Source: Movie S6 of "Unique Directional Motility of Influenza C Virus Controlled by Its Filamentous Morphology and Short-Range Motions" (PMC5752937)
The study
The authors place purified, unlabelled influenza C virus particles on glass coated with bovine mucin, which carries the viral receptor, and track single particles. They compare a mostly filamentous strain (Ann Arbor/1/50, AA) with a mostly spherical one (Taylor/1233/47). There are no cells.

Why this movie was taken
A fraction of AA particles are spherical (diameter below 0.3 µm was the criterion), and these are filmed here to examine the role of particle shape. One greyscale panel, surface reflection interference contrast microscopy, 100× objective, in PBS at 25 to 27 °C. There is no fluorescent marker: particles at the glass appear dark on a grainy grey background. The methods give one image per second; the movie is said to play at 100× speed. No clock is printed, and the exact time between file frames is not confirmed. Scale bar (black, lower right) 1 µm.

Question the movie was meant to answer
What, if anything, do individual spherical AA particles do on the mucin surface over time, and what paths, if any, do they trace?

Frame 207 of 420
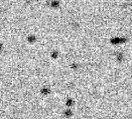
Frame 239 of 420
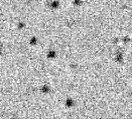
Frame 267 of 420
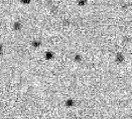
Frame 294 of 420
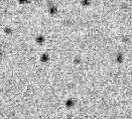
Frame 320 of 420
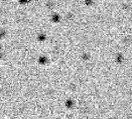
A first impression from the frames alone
One sphere makes an almost straight run of about 1 µm over more than 150 frames. Seen: the notes report this particle in fragments. Joined across the sheets, it looks like one sphere moving in one direction from about frame 216 to 375. It covers roughly 0.95 µm with almost no reversal and no visible change of heading, at about 6 nm per file frame. Slow stage drift is mainly at right angles to this, and other spheres at the same time move in other directions. This is longer and straighter than the short bent runs in the summary, which concluded that sustained directed travel was not shown. Inference: a sphere has no built-in long axis, so a held heading would need a self-made gradient (cleaved receptors behind, intact ahead) or a fixed uneven HEF distribution.

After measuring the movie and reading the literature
A round flu virus crawls nearly straight
One round influenza C particle crept about 0.8 µm across mucin-coated glass in a nearly straight line for about two and a half minutes; it is the straightest of nine moving particles in the movie and a clear case of the directional crawling that the source paper already describes for this strain.

First what is missing: nothing here measures receptors around this particle, so the cause of its straight path is untested. The closest test, anti-esterase antibody in S2, did not settle it. Fewer round particles moved afterwards (16 of 34 before; 8 of 52 and 6 of 62 after), as the paper's account of slowing predicts, but straight movers remained (6 of 16 before, 4 of 14 after). Numbers are small and the block may be partial.

What is seen is solid. A compact particle at the top edge of S6, followed without a break from frame 223 to 376, moved about 0.77 µm right at about 5 nm per frame, a little less than the reader's 0.95 µm. Before that it fades almost out, so joining the earlier part is likely rather than proven. Its net/path ratio is 0.97; none of 3,000 matched random walks went as far, although a walk with its own small turns in random order is not excluded (p = 0.06). It still keeps its heading 120 frames apart. It stalls near frame 310, then moves 4 pixels in about ten frames. Drift, edge cropping and a half-hidden filament were tested and do not explain it.

It is the straightest of 9 mobile tracks in S6. Five of 9 have at least one 100-frame window with ratio 0.9 or more, but only this one is straight nearly throughout; four reach only 0.54-0.77. In S7, none of 5 mobile Taylor tracks reaches 0.9 (best 0.79). So directed runs occur in AA spheres in two movies and were not found in the single Taylor movie, and many AA spheres wind, as the paper says.

The source paper contains most of this. It calls spherical AA viruses somewhat directional, gives an MSD exponent of 1.7 up to 50 s, plots a sphere travelling over 3 µm in one overall direction (Fig. 4B), and draws the depleted wake (Fig. 7). Its fit predicts about 0.87 µm rms at 150 s, so the distance is ordinary. What it does not report is how straight one sphere can be well past 50 s, taking one frame as one second.

The wake remains my best explanation, at about 55%, by inference. A lasting polarity of the particle competes: a simple persistent walk is this straight in 0.03% of cases at 50 s persistence and 10% at 200 s. Influenza A work expects rolling to suppress directionality in spheres, so a full count of spheres would be worth doing. On this evidence it is a clean case of a known behaviour.

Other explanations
1. Lasting polarity of the particle (uneven HEF, or a slightly elongated virion that crawls without rolling), about 25%. For: tight heading; straight movers remain after anti-ES (4 of 14). Against: optically round; EM in the paper describes dense HEF over the whole surface. Not resolvable here.
2. Pre-existing mucin feature or depleted track of an earlier virus, about 10%. Unseen; untestable in this crop.
3. Selection: it is the straightest of 9 mobile tracks. Contributes to the 0.97 value; cannot explain persistence as such (no random walk of 3,000 matched). A walk with its own small turns in random order is not excluded (p = 0.06).
4. Stage drift, flow or edge artefact, below 2%: drift mainly across the run, neighbours still, headings differ, cropping control clean.
5. Successive different particles, below 3% for frames 223-376; about 10% for joining 213-220 to the run.
6. Hidden filament moving sideways, about 2% (profiles).
The percentages for cause 1 and 2 compete with the 55% for the wake; the rest are doubts about the observation.

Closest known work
Nearest: PMC5752937, the source paper (opened, read): same system, phenomenon and proposed mechanism. Left as new: only single-particle straightness (0.97 over about 150 s), against an averaged description of under 50 s.
PMC6516830 (passages read): filamentous IAV with polarised HA/NA moves persistently for several µm; says the effect may be suppressed in spheres because they roll.
PMC5366856 (passages read): IAV crawling and gliding, random-walk MSD.
PMC10214370 (passages read): IAV on receptor gradients, no directional bias.
PMC6107293 (passages read): NA-driven rolling of spherical IAV by biolayer interferometry; cites filamentous ICV motility.
PMC10891099 (passages read): artificial spherical burnt-bridge motor with directional bursts, early MSD exponent 1.8; a sphere on a cleavable track can be directional.

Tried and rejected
Rejected for frames 223-376: drift, edge truncation, hidden filament, identity swap and uncorrelated random walk. Not rejected: a walk with the same small turns in random order (p = 0.06).
Against a general claim: other AA tracks wind (best 100-frame windows 0.54-0.77 in four of 9; 'topmid' loses its heading by 20 frames), and 10 of 16 mobile round tracks in S2 before antibody stay below 0.9.
A persistent walk fitted to values computed from the published fits gave about 15 s persistence, under which 0.97 never occurred; I do not lean on it, since one persistence time describes the two-piece fit poorly.
A faint particle ('fade') could not be tracked in its low-contrast stretches. S6 ratios in a check are not drift-corrected and are superseded by a check.
Correction: my first draft said S2 holds no isolated spheres. It holds many, so I ran the test.

